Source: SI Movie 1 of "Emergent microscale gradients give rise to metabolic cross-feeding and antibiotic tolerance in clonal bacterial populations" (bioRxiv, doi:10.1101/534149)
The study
The authors grow E. coli MG1655 as dense monolayers in PDMS chambers open on one side to a flow channel that supplies medium, and study how cells behave at different depths and under antibiotic exposure.

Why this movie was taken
It shows one deep chamber (40 µm wide, 60 µm deep, 0.76 µm high) through a change of media: low glucose (800 µM), then three hours with 50 µg/ml streptomycin in low glucose, then high glucose (10 mM) without streptomycin. The strain appears to be wild type with a kanamycin-resistant reporter plasmid, but is not named for this movie. The view is phase contrast, single panel, with no fluorescence shown. The opening to the flow channel is at the bottom and the back of the chamber at the top; the bright band near the opening is an imaging artefact. Time (h) and medium are printed top left, running from 1 h to 13 h. Images were taken every 6 min at 37°C. No scale bar is visible in the frames supplied.

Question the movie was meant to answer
How do cells at different depths of the chamber respond during and after the antibiotic pulse?

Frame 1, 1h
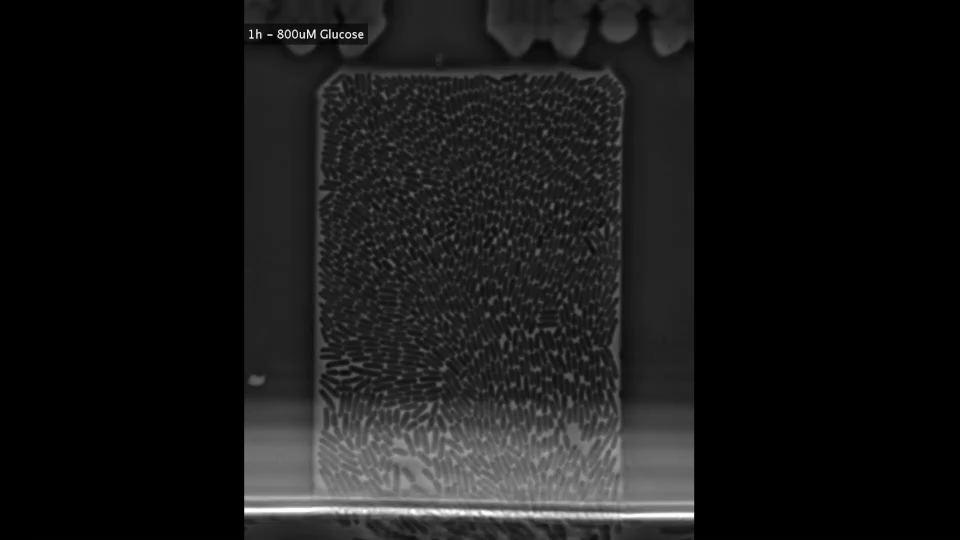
This chamber holds a single layer of clonal *E. coli* fed only through its open end, so each cell's diet depends on the neighbours between it and the flow channel. Glucose diffuses inward while cells near the opening consume it; at 800 µM, their uptake probably exhausts it well before the back wall. *E. coli* grown on richer supplies divides at a larger size, so cell size gives a rough record of local growth. The frame fits such a gradient: long, robust rods lie in the front third, while toward the back the cells become short, narrow and tightly packed, as expected of starved cells that have divided down without regrowing. One frame cannot show growth rate directly, but front growth would push surplus cells out into the channel, where rods are visible just beyond the opening. The small gaps near the front suggest a looser, moving layer, with no obvious sign of damage.

Streptomycin will now test this arrangement. It binds the 30S ribosomal subunit, causing mistranslation and blocking protein synthesis, and its uptake depends on the membrane potential. From other work, slow-growing, de-energised cells often tolerate it better. The question is whether depth shelters the hungry back cells, and whether they can regrow once the drug is replaced by high glucose.

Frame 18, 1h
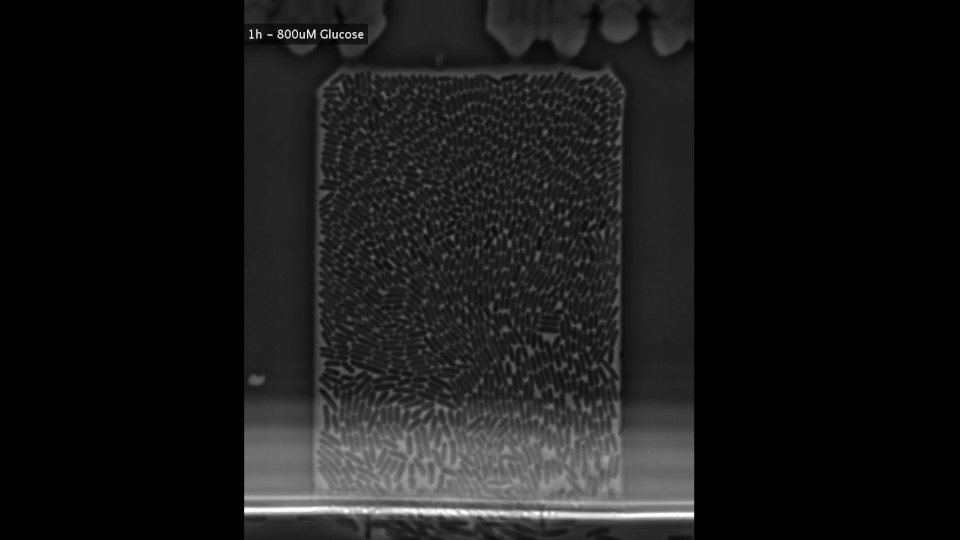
Growth is concentrated near the glucose supply, and its products are being pushed out of the chamber. In a packed monolayer walled on three sides, the outward speed of a cell adds up the growth behind it, so movement can be read as a growth map. The rearmost cells keep almost the same arrangement. A small stack of sideways-lying rods, just past mid-depth, shifts toward the opening by about 1 µm or less, while a gap several cell lengths further forward is carried roughly 3 µm. Closest to the channel, neighbours are replaced altogether, and gaps open, drift outward and refill.

This supports the starvation gradient inferred earlier: front cells probably take up most of the glucose, leaving those behind too little to elongate measurably. Drag from the flow may help pull cells from the mouth, but alone it would not keep refilling the space. Very slow growth at the back remains possible. Streptomycin has not yet arrived, so this is the baseline.

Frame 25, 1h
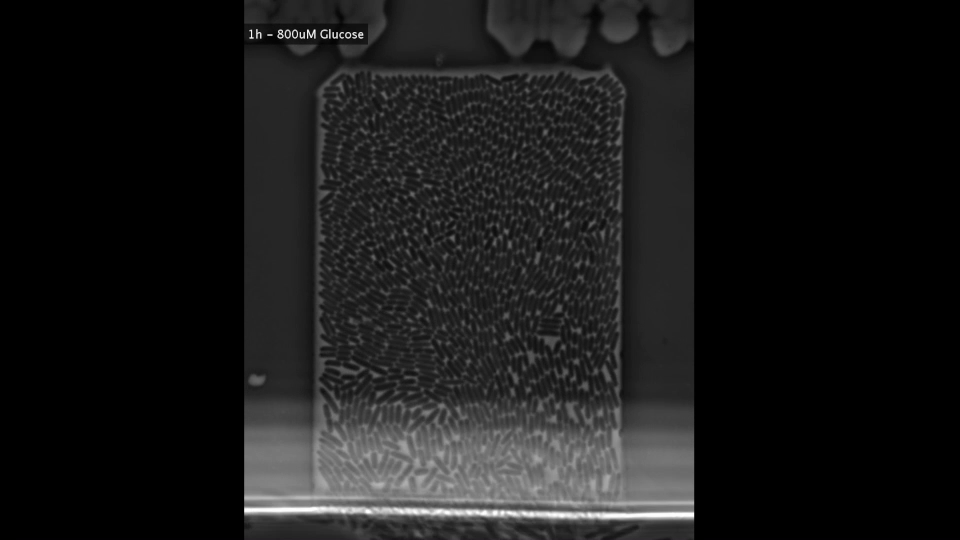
The colony is still growing as a steady conveyor: cells near the glucose supply elongate and divide, and the surplus leaves through the opening. The rearmost cells again hold their places, and the sideways stack past mid-depth advances only about 0.5 µm. A gap further forward travels almost 2 µm, while the outermost cells are largely rearranged or replaced. The repeated pattern strengthens the growth-gradient reading.

Growth is also reshaping the packing. The triangular space just ahead of the stack widens, because rods in front move away faster than those behind follow. On the other side of the chamber, a patch of sideways rods becomes a more coherent block beside rods pointing toward the exit. Rods push mainly along their long axis, so this block is probably pressing on its neighbours and turning some of them, although passive shear from the outflow could do the same. No cells look damaged, and streptomycin is still absent.

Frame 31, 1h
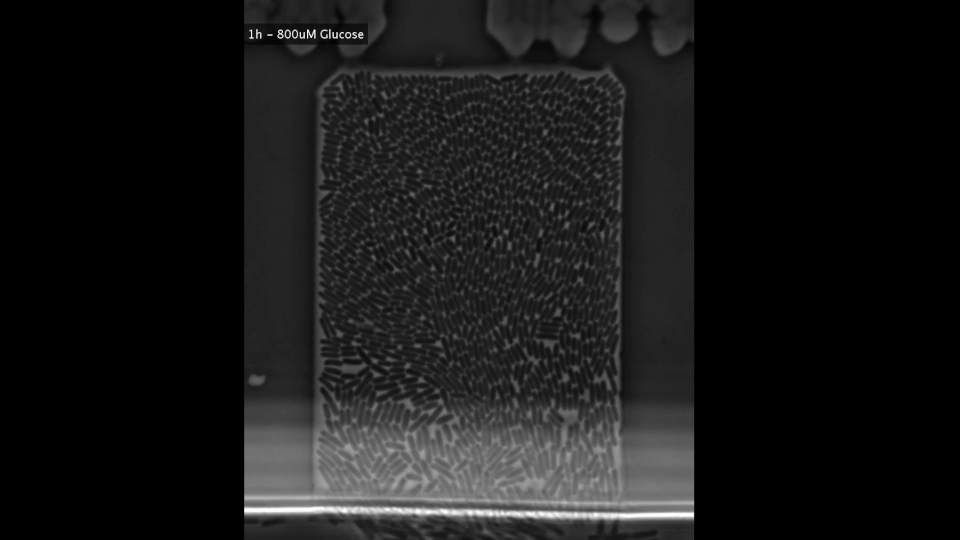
Growth near the opening is still driving the outflow, but the layer has moved unevenly, with modest advance followed by a larger rearrangement at the front. The back half keeps its packing almost rod for rod, and the sideways stack advances only about 0.5 µm, so the depth profile of growth seems unchanged before streptomycin.

The triangular space ahead of the stack narrows without closing as neighbouring rods crowd in, while a wider void opens several cell lengths nearer the channel. The triangle's earlier widening was therefore a temporary packing defect, not steady separation. Elongating rods probably wedge against each other and the walls until one slips, letting a group shift together; a brief tug from the channel flow could do the same. The sideways block on the other side is loosening too, and rods at its inner edge now slant toward the exit, consistent with outflow reorienting them. None of these voids looks like a lysed cell.

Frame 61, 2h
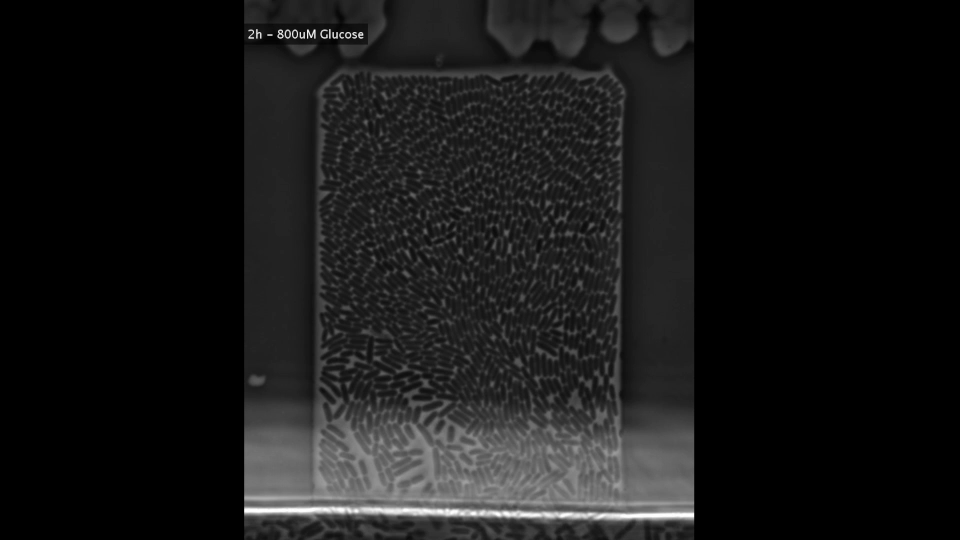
The zone of growth first shrinks toward the channel, then partly recovers, and the front finally loosens abruptly. Early in the interval, the layer almost stops moving as far forward as about 35 µm from the back wall, although rods from roughly 18 µm onward were expanding in the first hour; only the front 15-20 µm keeps growing. Movement then picks up in the front half, while cells around mid-depth still add little. Less glucose reaching the chamber, perhaps through weaker channel flow or crowding at the mouth, would produce such a retreat, but supply itself is not shown.

The stack of sideways rods stays nearly in place, while the void nearer the channel drifts outward and widens. At the end the stack splays and tilts, the sideways block opposite breaks into loosely scattered rods, and wide lanes open near the mouth. Growth alone should fill space, not suddenly open it, so a mechanical change probably released the layer: a flow pulse in the channel, perhaps while supplies were handled, or jammed rods slipping together. The rearmost cells keep their packing. The label still reads low glucose and the loosened rods look intact, so neither change can be credited to streptomycin.

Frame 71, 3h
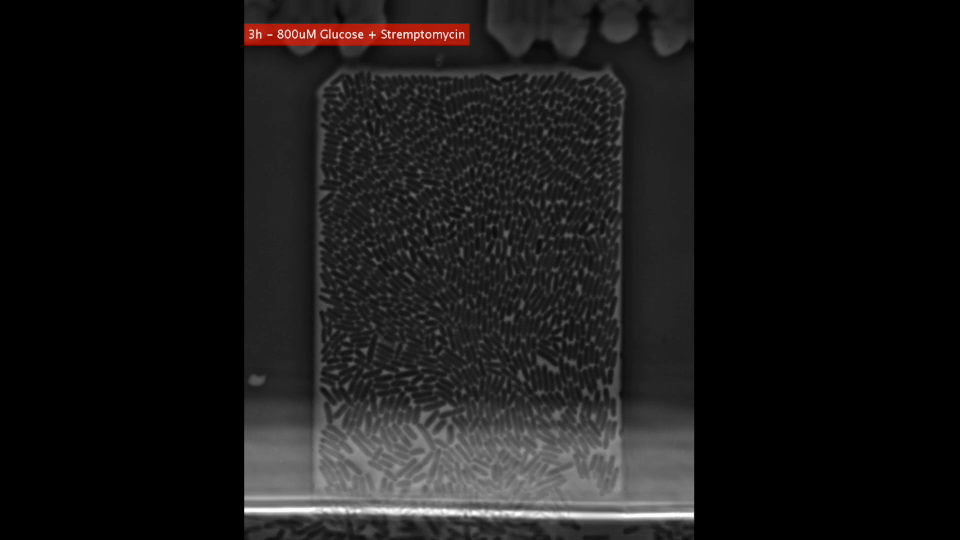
The glucose-fed front repacks as the medium label changes to streptomycin, and the drug has no clear effect yet. Lanes opened by the earlier release narrow as rods crowd into them, and the scattered sideways rods on one side become denser. The void on the other side drifts outward and then closes. The tilted stack moves only about 0.5 µm, while rods just ahead move about 1 µm, widening the gap between them. This fits continued elongation near the glucose supply, though sliding cells could fill some space.

At the end, a new clearing opens at one corner of the mouth beside intact rods, so local escape or flow is likelier than lysis. The rearmost cells again keep their packing.

The switch is too recent to judge sensitivity. From other work, streptomycin enters slowly at first, and faulty membrane proteins then speed its uptake, so growth can outlast its arrival. Actively respiring front cells will probably be affected first.

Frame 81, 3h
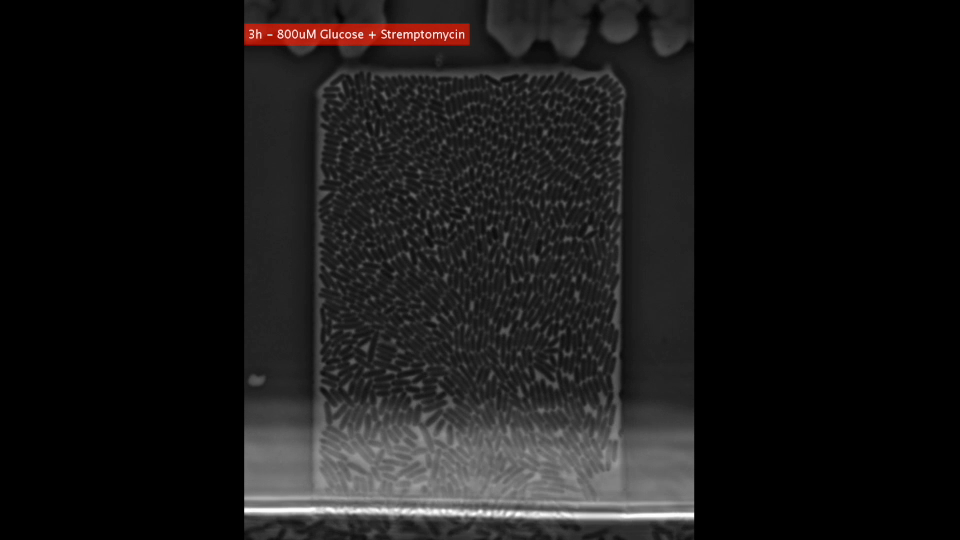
Cells between about 18 and 30 µm from the back wall are still expanding under streptomycin, by roughly a fifth of their length per hour, so the drug has not yet stopped growth there. The tilted stack advances slightly more than 1 µm and a gap just behind it about 1.5 µm. Averaged across the chamber, outward speed barely rises farther forward, so cells closest to the drug and glucose may already be adding little. Compaction of the loose front could hide some elongation, as rods fill much of the space near the mouth.

The outflow is uneven. Rods in the central file point toward the exit and slide past the sideways rods on one side, which hardly move and are probably jammed against the wall. At the opposite corner a group of rods leaves or is replaced by others, with no sign of lysis.

A molecule of streptomycin's size should diffuse 60 µm in seconds, so any delay probably reflects slow uptake and accumulating translation damage, not slow penetration. The rearmost cells stay put, which, as they were already barely growing, says nothing about tolerance.

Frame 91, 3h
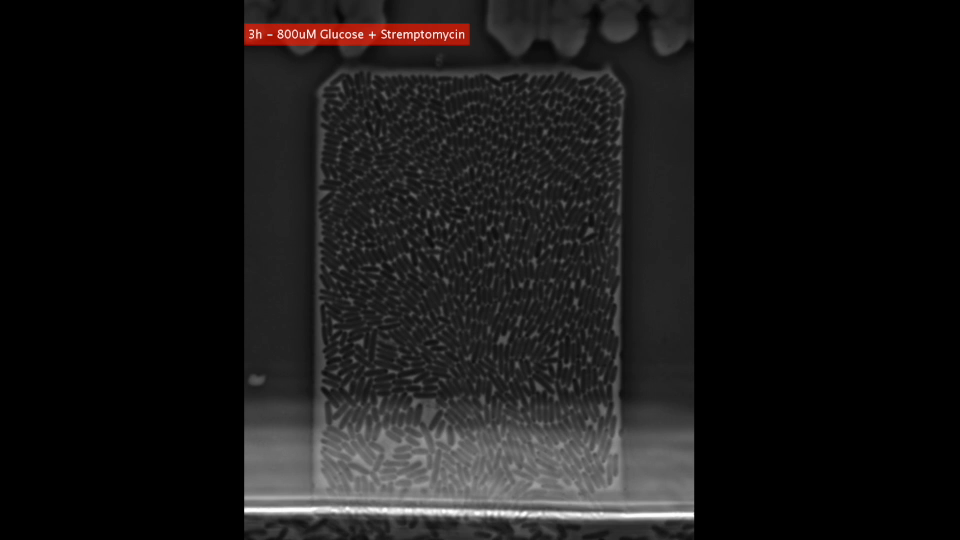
Outflow under streptomycin is now driven from around mid-depth, while the front adds almost nothing. The tilted stack, the gap behind it and another gap a few cell lengths deeper all move outward by about 1 µm, almost as a block. Cells about 18-30 µm from the back wall are still expanding, as they did in the first hour, but speed no longer rises toward the mouth as it did then. The best-fed cells therefore seem to be the first to stop elongating. Faster drug uptake by energised cells would explain this order. The rearmost rods again keep their places.

Pushing is not the whole story. At mid-depth near one wall, two rods separate and open a small void, so the rod ahead was probably dragged by moving neighbours. On the opposite side of the front, sideways rods line up into a tighter pile, and a clearing opens just ahead of it, probably as jammed rods slip. The corner that emptied earlier refills.

The rods show no clear swelling or loss of contrast, so arrest here does not break cells open, and motion alone cannot tell how many remain viable.

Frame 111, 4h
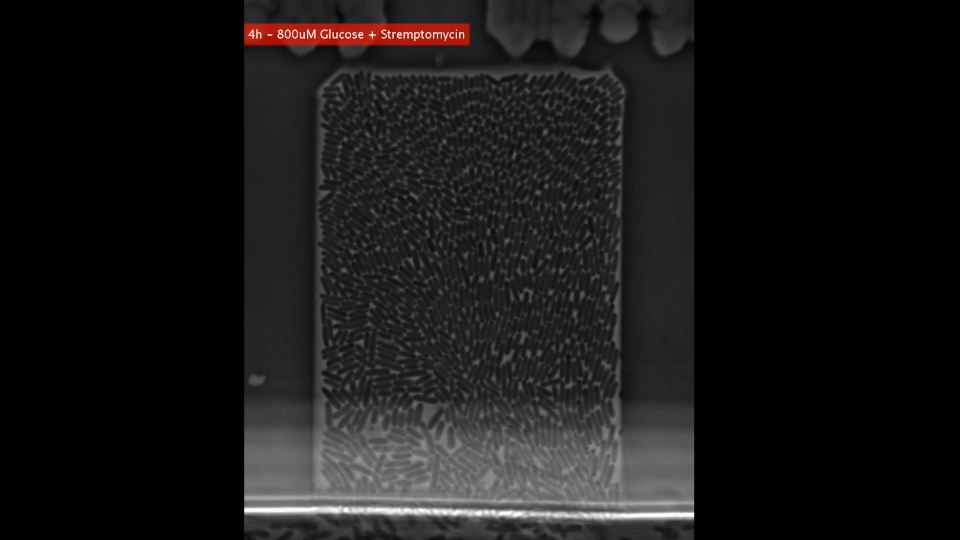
The front third has largely stopped elongating under streptomycin, while a belt around mid-depth still pushes it outward. Rods in the centre and opposite half stream toward the exit, but at nearly the same speed from about 30 µm deep to the mouth, so they are carried rather than growing. In the clearing ahead of the sideways pile, individual rods keep almost the same place and length although they have free space beside the glucose, so jamming alone does not explain their stillness. Arrest by accumulated translation damage is the likely cause.

The gap behind the tilted stack travels about 2-2.5 µm and the stack about 1.5 µm, while a second slit opens just behind that gap as rods separate unevenly. Expansion in the belt behind them continues at 15-20% per hour. A few rods there now carry a dense spot at one end, not seen at the start of the interval; these could be clumps of mistranslated protein, which streptomycin is known to induce in *E. coli* (PMC6112618). The rearmost cells hold their places, and I see no clear lysis.

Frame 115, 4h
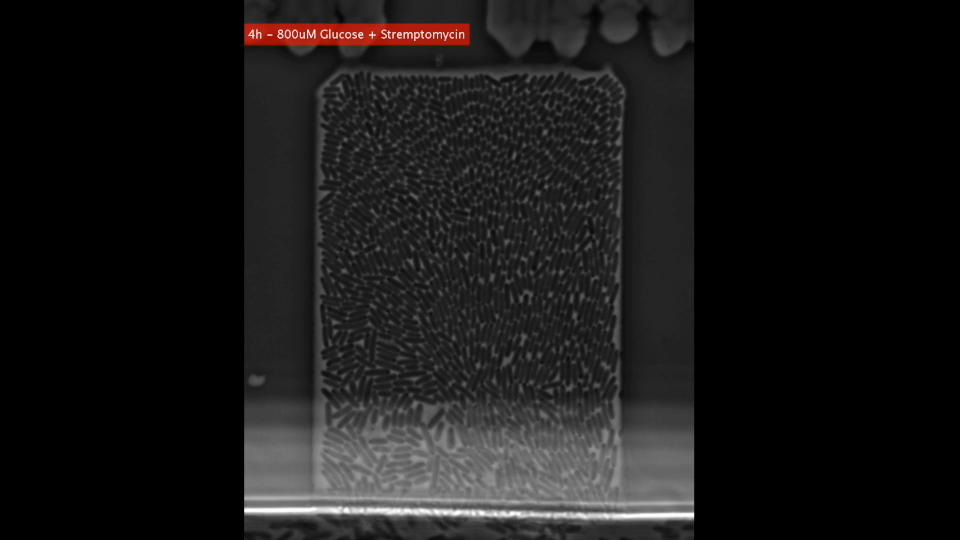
Crowded rods in the central front have slipped toward the exit and repacked, while most of the colony barely moved. The file beside the clearing shifts, its rods close the space next to the isolated rods, and a diamond-shaped gap nearer the mouth partly fills. The gaps behind the tilted stack move only about 0.3 µm over the same interval, so new growth behind the file cannot account for so large a move. Stress stored by earlier elongation probably gave way as jammed rods slid; a tug from the channel flow is the alternative.

The isolated rods in the clearing again keep their place and length even as neighbours slide past, which fits the suspected arrest under streptomycin. The sideways pile and the rearmost cells are also still. This interval is short, so the small displacement deeper in does not by itself prove that growth has slowed. No cell has visibly lysed; arrest without lysis is what a ribosome-targeting drug would be expected to give, so intact rods say little about survival.

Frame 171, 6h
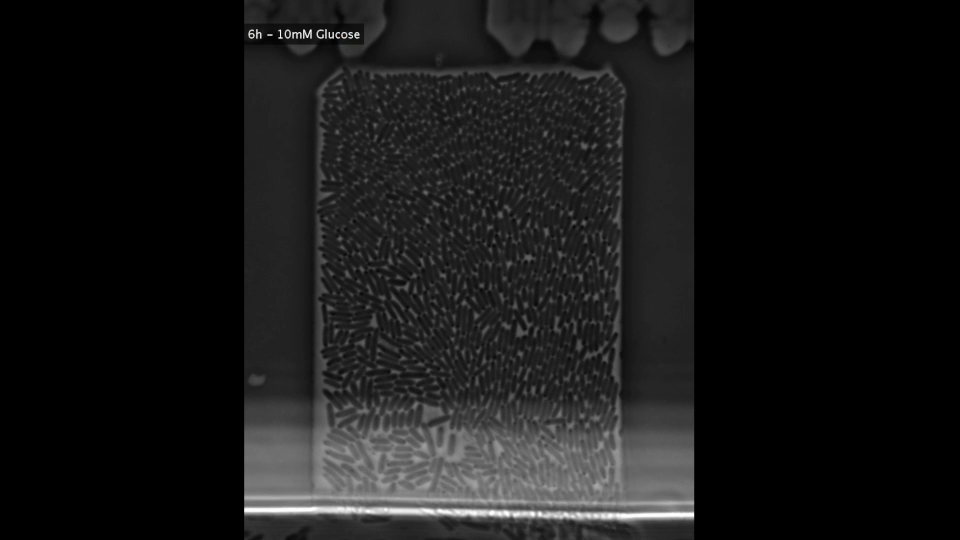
Growth has moved backward: the front half has stopped elongating under streptomycin, while cells behind mid-depth begin to grow. Rods about 9-18 µm from the back wall, almost still until now, start expanding while the label still reads streptomycin and low glucose, and reach nearly 20% per hour. Ahead of them outward speed is flat, so a gap near mid-depth and a sideways rod nearer the mouth travel 4-5 µm together, carried and not elongating. Probably the arrested front leaves glucose unused, and it now reaches cells that were hungry and had taken up less drug. The rearmost rows, within about 5 µm of the wall, still hardly move.

The pile and the isolated clearing rods keep their lengths, confirming arrest there. At mid-depth, where rods look longer and stouter, most of the tips now bear a dense spot; spots multiply during the drug, which fits polar aggregates of mistranslated protein (PMC6112618), though phase contrast cannot identify them. These cells are therefore probably drug-damaged even as they grow.

Late in the interval, outflow nearly doubles and mid-depth rods splay and open a void. High glucose cannot be credited for growth that began before the switch. No lysis is evident.

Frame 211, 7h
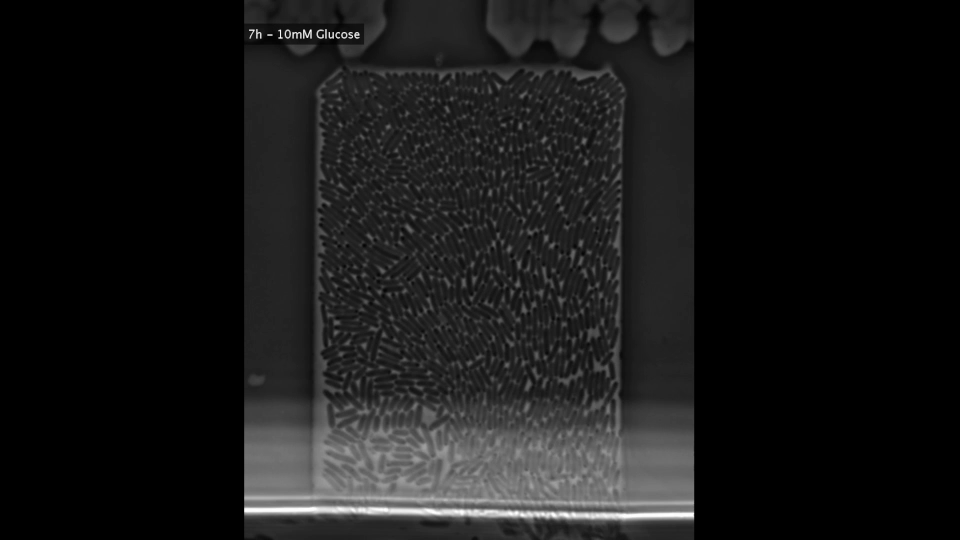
Growth now spreads to the last starved cells, those against the back wall. Rods about 9-18 µm deep were already growing before the switch, but the rearmost rows stay nearly still for the first half of the interval and then expand, shift out of packing held since the start, and look longer and stouter. That delay after the label change fits 10 mM glucose reaching cells once cut off by their neighbours, helped by an arrested front that consumes less. Their enlargement implies enough working ribosomes to build new mass, so hunger probably limited their streptomycin uptake. It does not yet prove lasting recovery, since cells can elongate without surviving to divide.

This growth adds to the outflow, which rises from about 4 to 7 µm per hour on the freer side. A triangular gap just past mid-depth travels about 5 µm toward the exit, and slits open between rows farther forward. The sideways pile opposite barely moves or lengthens despite the richest supply, and an angled rod in the clearing beside it also stays, consistent with persistent drug damage. Rods around mid-depth still carry dense tips, while those near the back wall mostly lack them, as expected if they made little faulty protein. No lysis is evident.

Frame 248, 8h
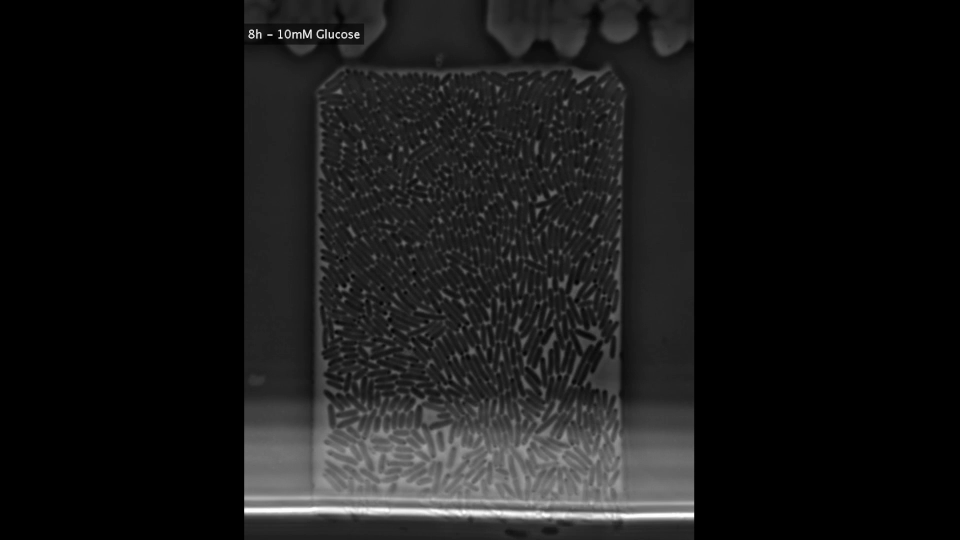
The regrowing deep cells are now repopulating the freer half of the chamber, while many front cells near the opposite wall remain arrested. The rear 18 µm expands by 25-30% per hour, as fast as the cells ahead of it, so the wall of starved cells present at the start is gone. Back-wall rods lengthen, slant and slide into new packing. Stouter rods then stream outward from mid-depth at up to 15-19 µm per hour, replacing much of the slimmer front layer. Voids open ahead of the faster stream, collapse and reopen, ending as a broad clearing by the wall. Uneven slipping, perhaps with drag from the channel, probably tears these spaces open; I see no ghosts or debris suggesting lysis.

The arrested rods keep nearly the same places, angles and lengths despite 10 mM glucose and open space around several of them. Jamming therefore cannot be the whole explanation; lasting translation damage from streptomycin is likelier.

Sustained enlargement and outflow strengthen the case that hunger spared deeper cells, but I cannot trace individual divisions or call the arrested cells dead.

